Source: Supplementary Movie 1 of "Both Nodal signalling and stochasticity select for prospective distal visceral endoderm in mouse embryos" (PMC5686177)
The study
The authors ask how the cells that will form the distal visceral endoderm, a tissue that sets up the anterior–posterior axis of the mouse embryo, are selected around the blastocyst stage. They use fluorescent reporter transgenes, live imaging, inhibitors, mRNA injection, mutants and laser ablation of cells.

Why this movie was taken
To follow a signalling reporter and Lefty1, a marker gene for the prospective distal visceral endoderm, together in one living embryo. An E3.2 embryo carrying two transgenes was cultured, with no inhibitor mentioned. A7-Venus (green) has seven tandem Foxh1-binding sequences and reports Nodal-Foxh1 signalling activity; Lefty1(Cherry) BAC (magenta) reports Lefty1 expression. Panels: top left, apparently bright-field (unlabelled); top right, A7-Venus; bottom left, Lefty1(Cherry); bottom right, apparently the merge, with clock (h:min). Confocal z-stacks (3 µm steps, 20× objective) every 15 min, 00:00 to 09:00, 37 frames. No scale bar is visible in the first and last frames. Coloured arrowheads are added annotations.

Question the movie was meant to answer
When and where does each reporter become detectable, if at all, and how do the two signals relate in space and time?

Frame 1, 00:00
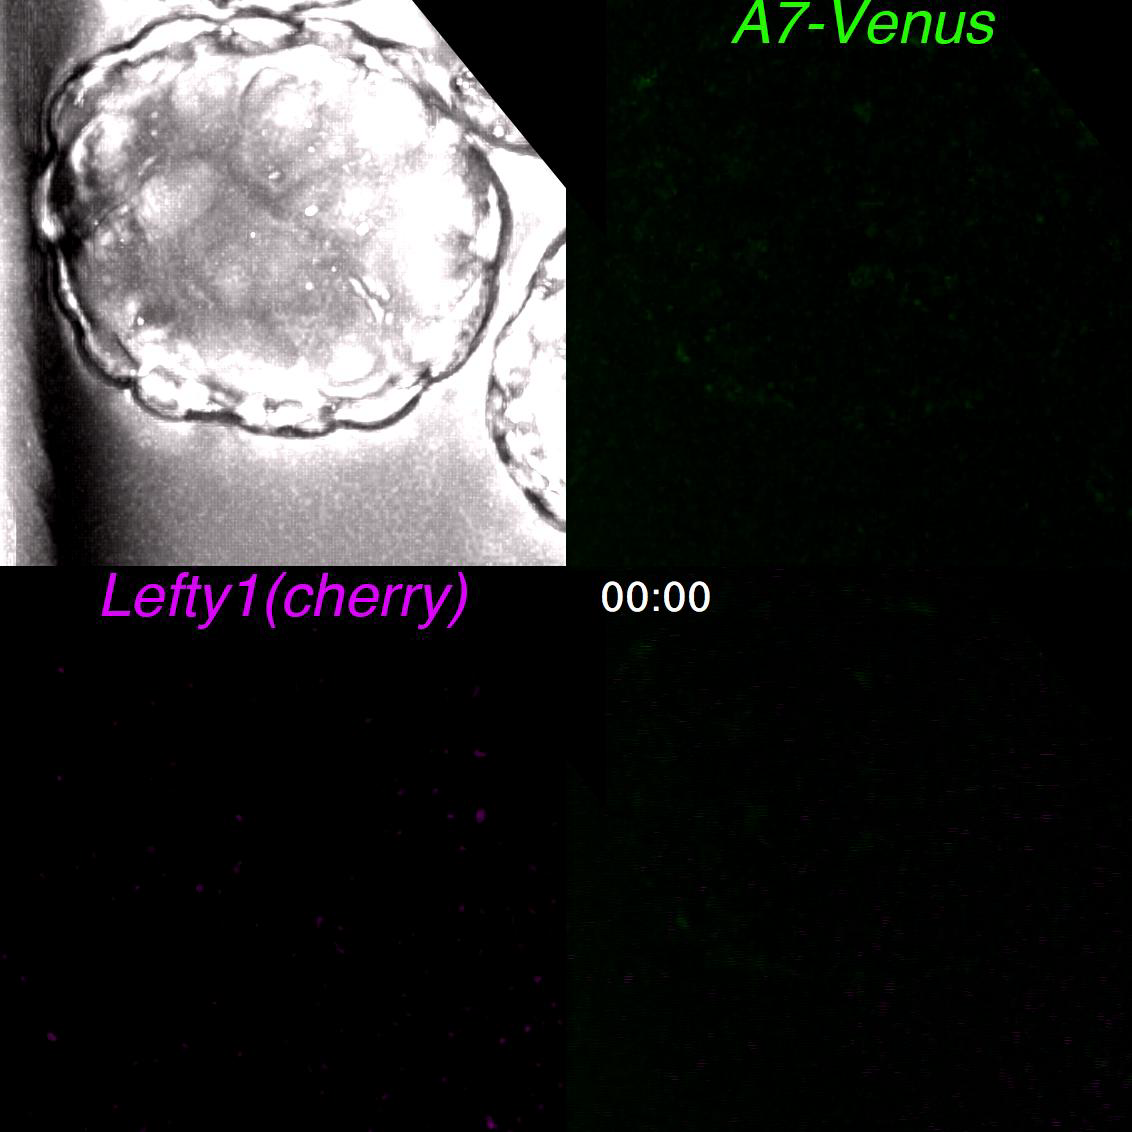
The embryo is an early blastocyst: a trophectoderm epithelium encloses the inner cell mass and a fluid-filled cavity. In mouse embryos at about this age, inner cells are beginning to separate into epiblast and primitive endoderm, and the latter later gives rise to visceral endoderm, including its distal signalling population, the DVE.

From other work, Nodal acts through activin-type receptors and its co-receptor Cripto to activate Smad2/3, which partners with Foxh1 on target enhancers. A7-Venus reads out that step. Lefty1 is itself a Nodal-responsive gene, and its secreted product inhibits Nodal, so a cell that switches it on may restrain signalling around it. Following both reporters asks whether Foxh1-dependent activity precedes Lefty1, and whether the same cells carry both.

At 00:00 neither reporter is convincingly on. Scalloped, rounded outer cells surround the embryo in bright-field, but the inner cell mass and cavity are hard to delimit in this view. A7-Venus gives only faint, patchy haze without clear cell outlines, and Lefty1(Cherry) only scattered specks, some outside the embryo, so probably noise. This does not prove the pathway is silent: fluorescent protein must be made and mature before it shows, so weak or recent signalling could still lie below detection.

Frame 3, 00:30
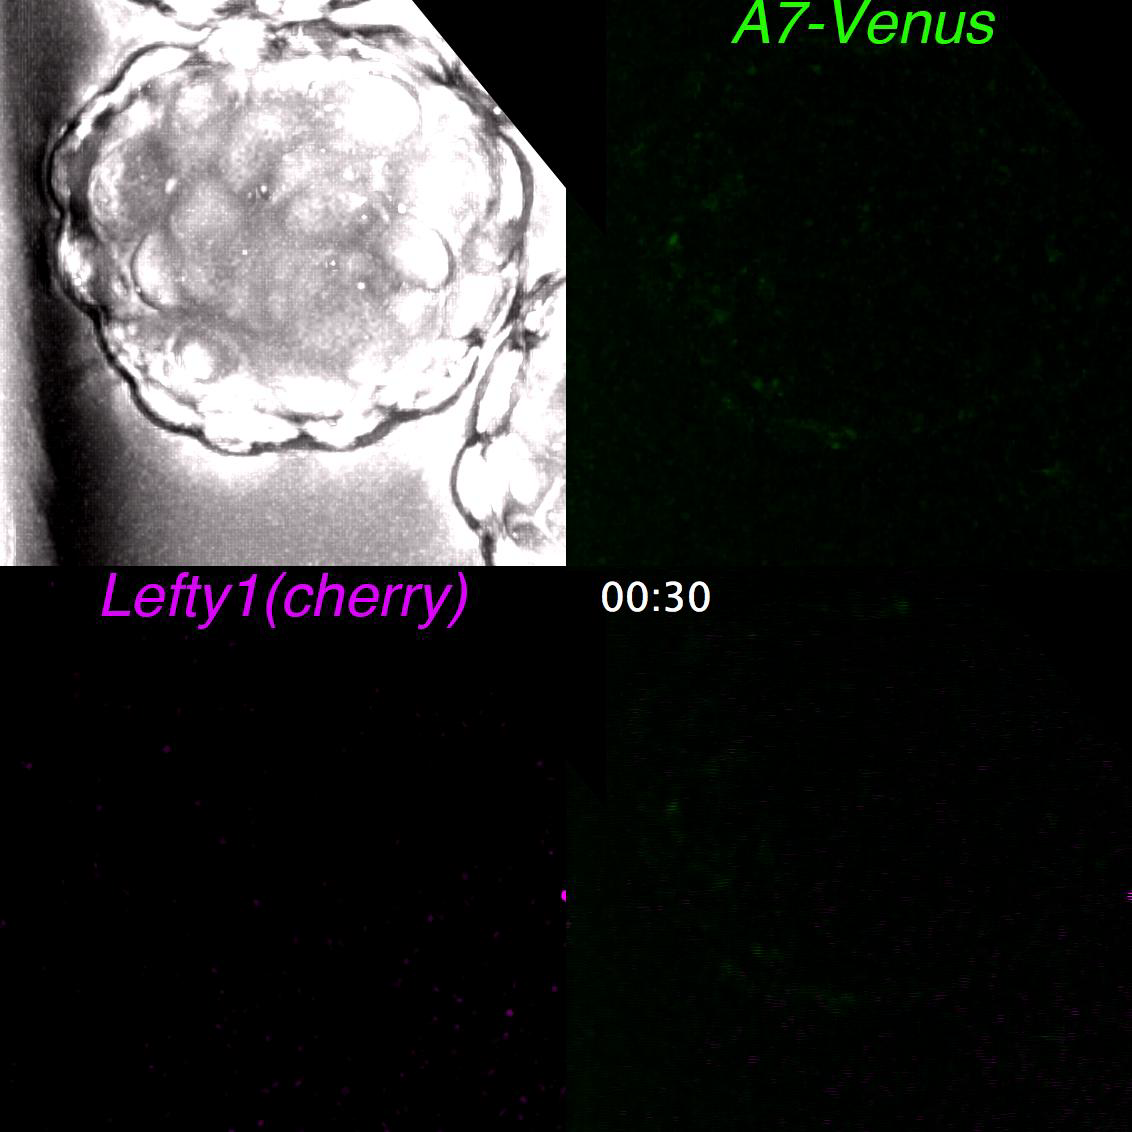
Neither pathway readout has clearly switched on yet: no cell has accumulated enough Venus or Cherry to stand out. The weak A7-Venus patches lie mostly along one side of the embryo's rim and look slightly stronger than before, but they shift between time points and do not fill a recognisable cell, so they could be autofluorescence or the very start of Foxh1-dependent transcription. The Lefty1(Cherry) specks do not persist in the same places from one time point to the next, which supports the earlier reading of noise; the one brighter spot lies at the edge of the field, outside this embryo.

The embryo itself is not static. The scalloped outer layer stays continuous while its outline shifts, and rounded cell profiles now show at opposite sides of the interior. Cells may be rounding or rearranging as the cavity fills, but the whole embryo has also shifted, and a small roll or change of focal plane would expose different cells, so cavity expansion or division cannot be claimed.

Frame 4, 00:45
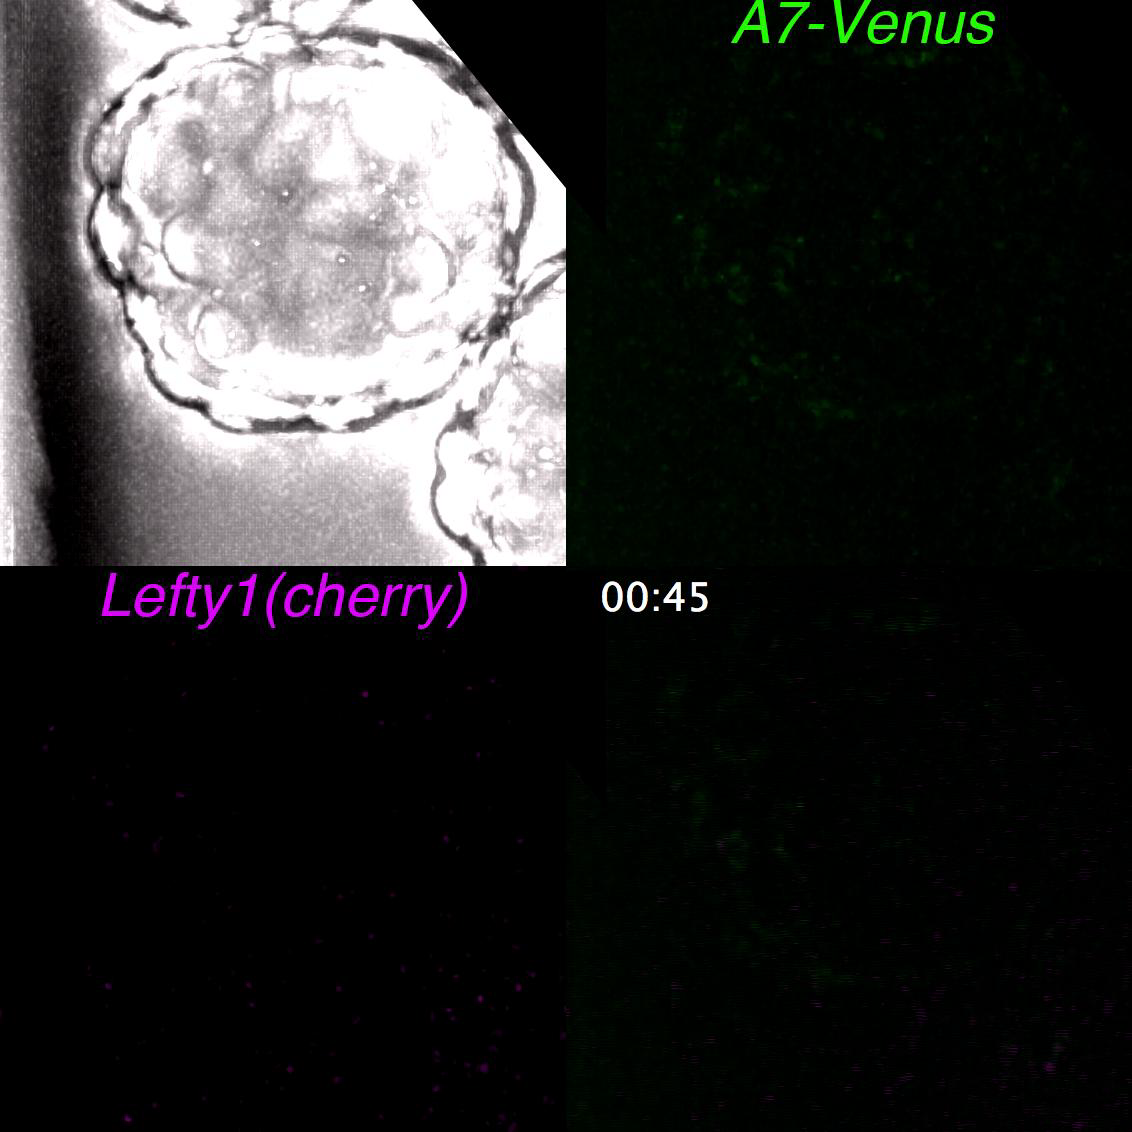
Across this interval the blastocyst probably contracts slightly. The outer layer draws in by several percent, most on the side away from the neighbouring embryo. Rounded profiles on opposite sides of the interior come closer together, and small granules between them keep their arrangement but crowd together. That shared inward movement fits real shrinkage better than a change of focus alone, although some roll remains possible. Cultured mouse blastocysts are known to lose cavity fluid through brief leaks in the trophectoderm seal and then refill, so a small leak is a reasonable guess. The scalloped epithelium stays continuous, and no full collapse is seen.

Neither reporter has clearly switched on. The weak A7-Venus haze follows the rim inward, so some of it probably comes from the embryo itself, but it still outlines no cell, and autofluorescence remains as likely as early Foxh1-dependent transcription. Lefty1(Cherry) still shows only scattered, changing specks, with no cell-like signal.

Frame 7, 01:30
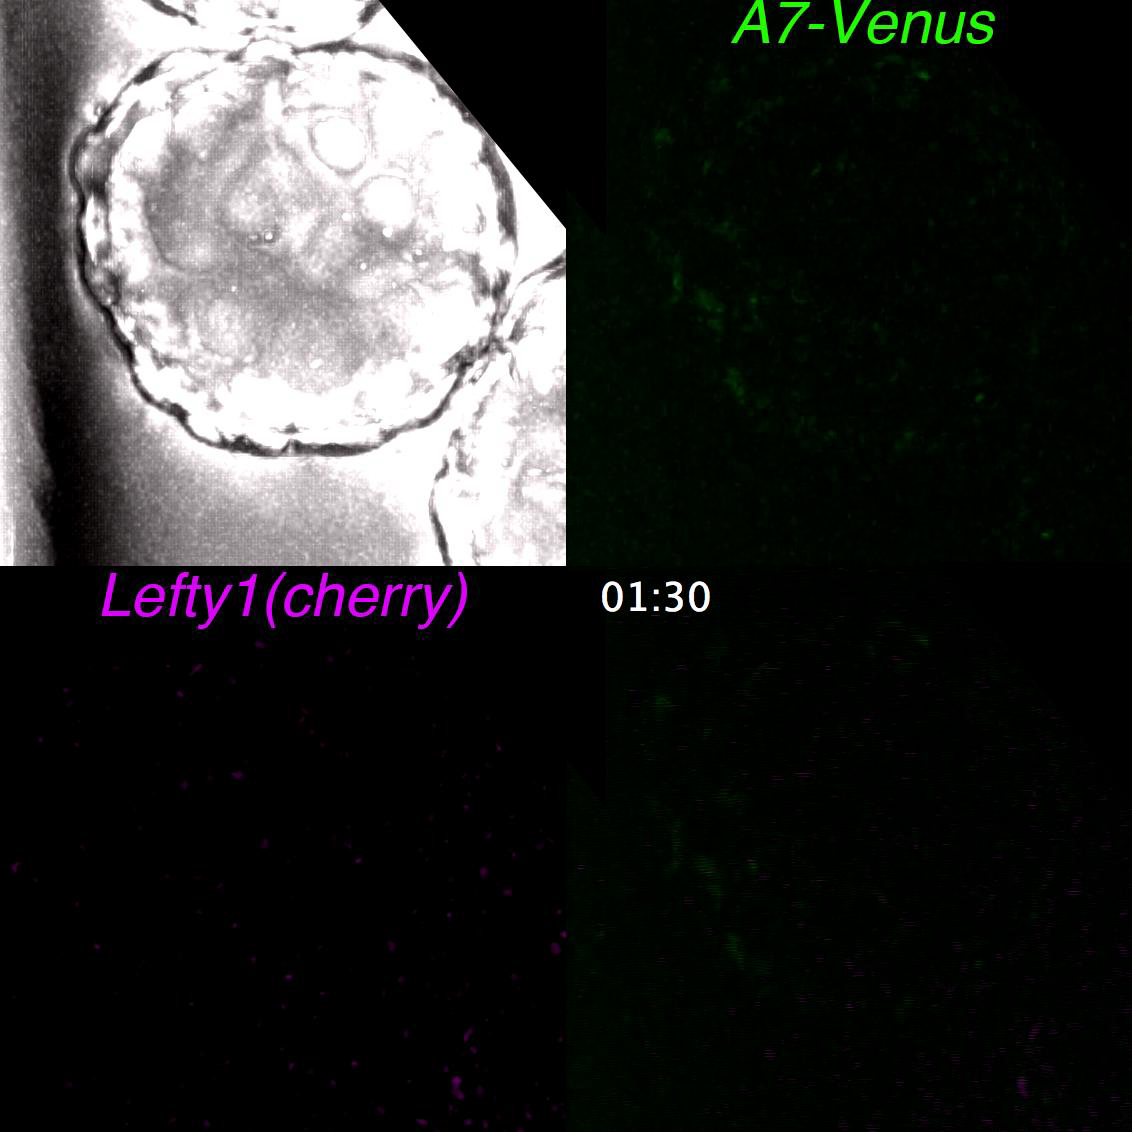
The blastocyst has stopped shrinking, but any refilling is still small. Its mean diameter is only about 1–2% above that at 00:45, close to what can be resolved, and most of that gain is present by 01:15. The outer epithelium does change from scalloped to smoother, as expected if cavity fluid begins to stretch the trophectoderm again. In mouse blastocysts the Na+/K+-ATPase of the trophectoderm sets up the ion gradient that draws water into the cavity (PMC3162003). This fits recovery from the small leak guessed earlier, but the neighbouring embryo's edge smooths too, so a shared focus shift may contribute. Two rounded profiles have become distinct inside while earlier ones faded; roll or focus could explain that, so division is not established.

A7-Venus patches recur along the rim away from the neighbour and are brighter than at 00:45, by more than the surrounding background changes. Weak Foxh1-dependent activity there is possible, but no cell is outlined and autofluorescence fits as well. Lefty1(Cherry) remains undetectable here. However, its brighter spots recur over the neighbour, so not every speck is random noise; they could be real expression there or autofluorescent debris.

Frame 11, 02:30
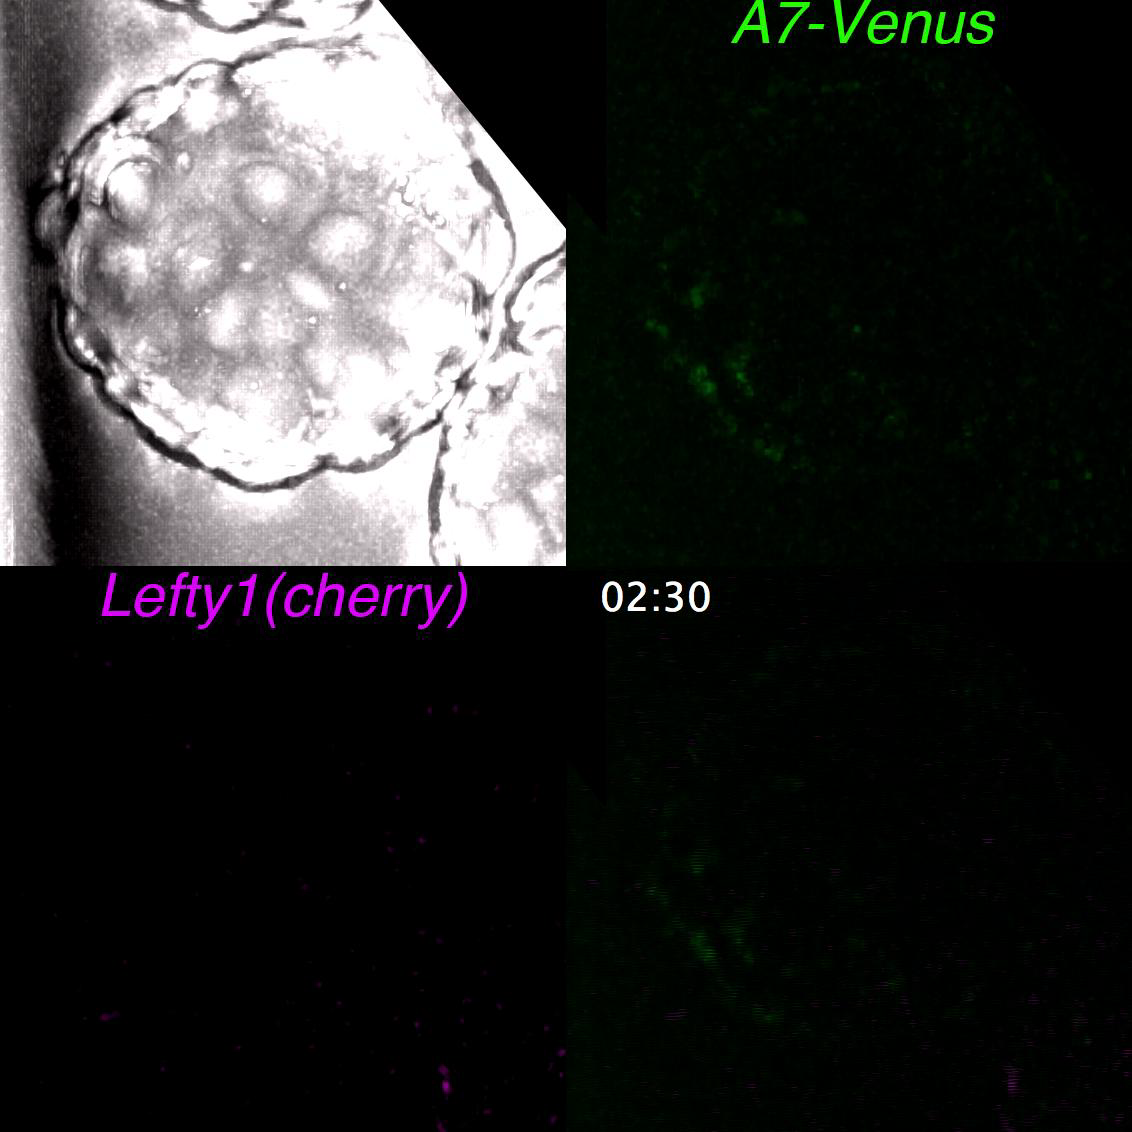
Foxh1-dependent transcription may be starting weakly along the rim away from the neighbouring embryo, but this is not yet separable from autofluorescence. A7-Venus becomes more continuous there by 02:00, dips at 02:15, then returns as brighter clumps at and just inside the rim. The gain is larger than the change in background, and its recurrence on the same side makes noise alone less likely. However, no whole cell is outlined, inner and outer cells cannot be told apart, and the medium beyond that rim is also the haziest part of the field. Lefty1(Cherry) shows no matching signal; its brightest spots still lie over the neighbour. An order of the two reporters cannot be read from this.

The blastocyst also enlarges, by about 4% in mean diameter, mostly after 01:45, while the neighbour's near edge barely shifts. This supports refilling, probably by trophectoderm fluid pumping, with some roll possible. Many rounded profiles, each roughly an eighth of the embryo's width, fill the interior by 02:30; at that size some may be nuclei rather than cells. Their near-simultaneous appearance suggests a different layer in focus rather than a burst of division.

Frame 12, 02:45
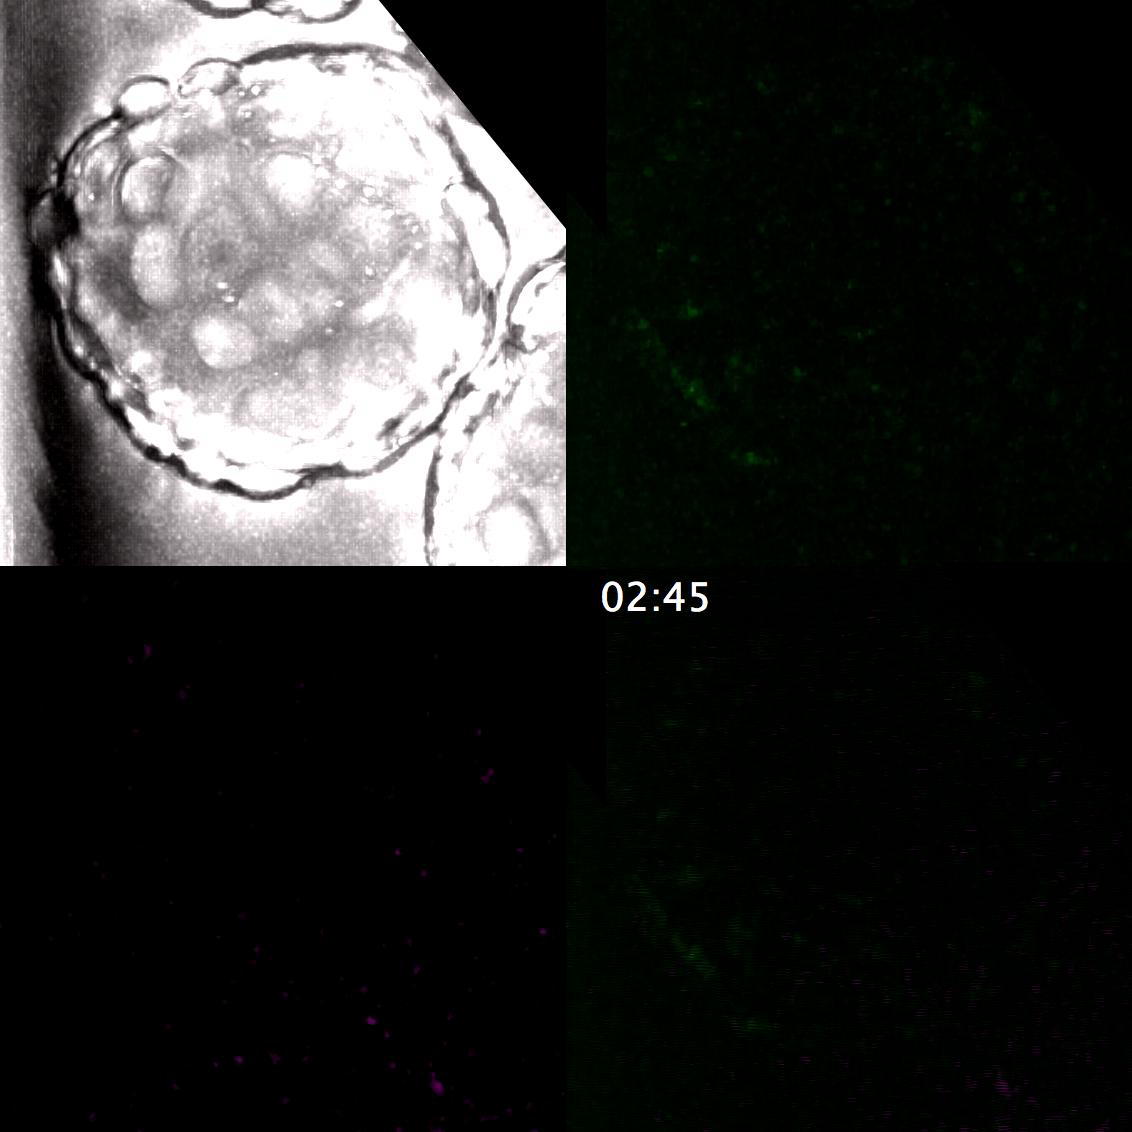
The weak A7-Venus signal on the side away from the neighbouring embryo persists but has not strengthened, so it adds no evidence that Foxh1-dependent transcription is building up. It again traces a broken arc along and just inside that rim, dimmer and less clumped than at 02:30. A drop this small in 15 minutes is within the earlier flicker and is no evidence that signalling fell, because Venus protein would not normally clear so quickly. No whole cell is outlined. Lefty1(Cherry) still has only changing specks here, while its brightest spot again lies over the neighbour, so there is no overlap to interpret.

The blastocyst is nearly constant in size, so the refilling has slowed or paused. Its inner profiles change markedly and a new one appears in the neighbour, suggesting a focus shift, perhaps with some roll, rather than divisions. Rounded profiles also bulge from the outer layer, but could be cells newly in view.

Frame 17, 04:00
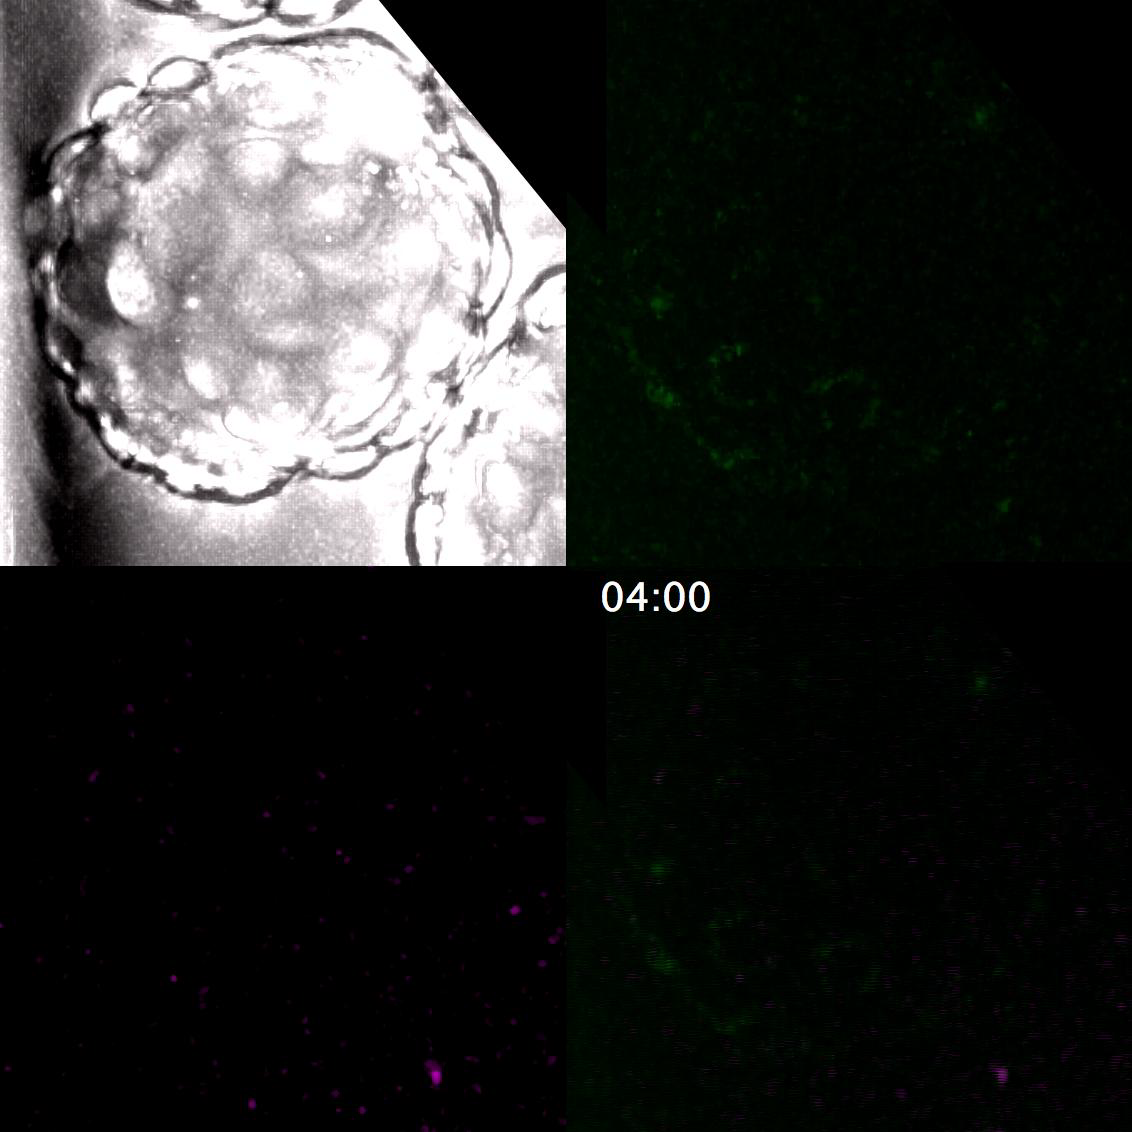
Foxh1-dependent transcription now has weak candidate sites, but no convincing cell. A7-Venus keeps its arc along the rim away from the neighbouring embryo throughout, peaking at 03:45 and then returning to its earlier level, so there is no steady accumulation. From 03:30 it also forms curved, incomplete outlines deeper inside; by 04:00 two partial loops of roughly cell size are present. Such loops fit signal in the periphery of individual cells better than random noise, but autofluorescent cytoplasm could look the same, and they are too incomplete to assign to epiblast, primitive endoderm or trophectoderm. A separate compact focus just inside the opposite rim appears at 03:30, becomes nearly as bright as the arc at 03:45 and is dimmer by 04:00; it is much smaller than a cell and may be debris.

Lefty1(Cherry) shows no cell in this embryo. The recurrent spot just inside the neighbour's edge is stronger and now coincides with a Venus spot, so both reporters could be on there, or the material could be broadly autofluorescent.

The blastocyst enlarges by only a few percent. At 03:30–03:45 rounded profiles sit inside angular cell borders, supporting the suggestion that some are nuclei; they blur by 04:00, probably through focus.

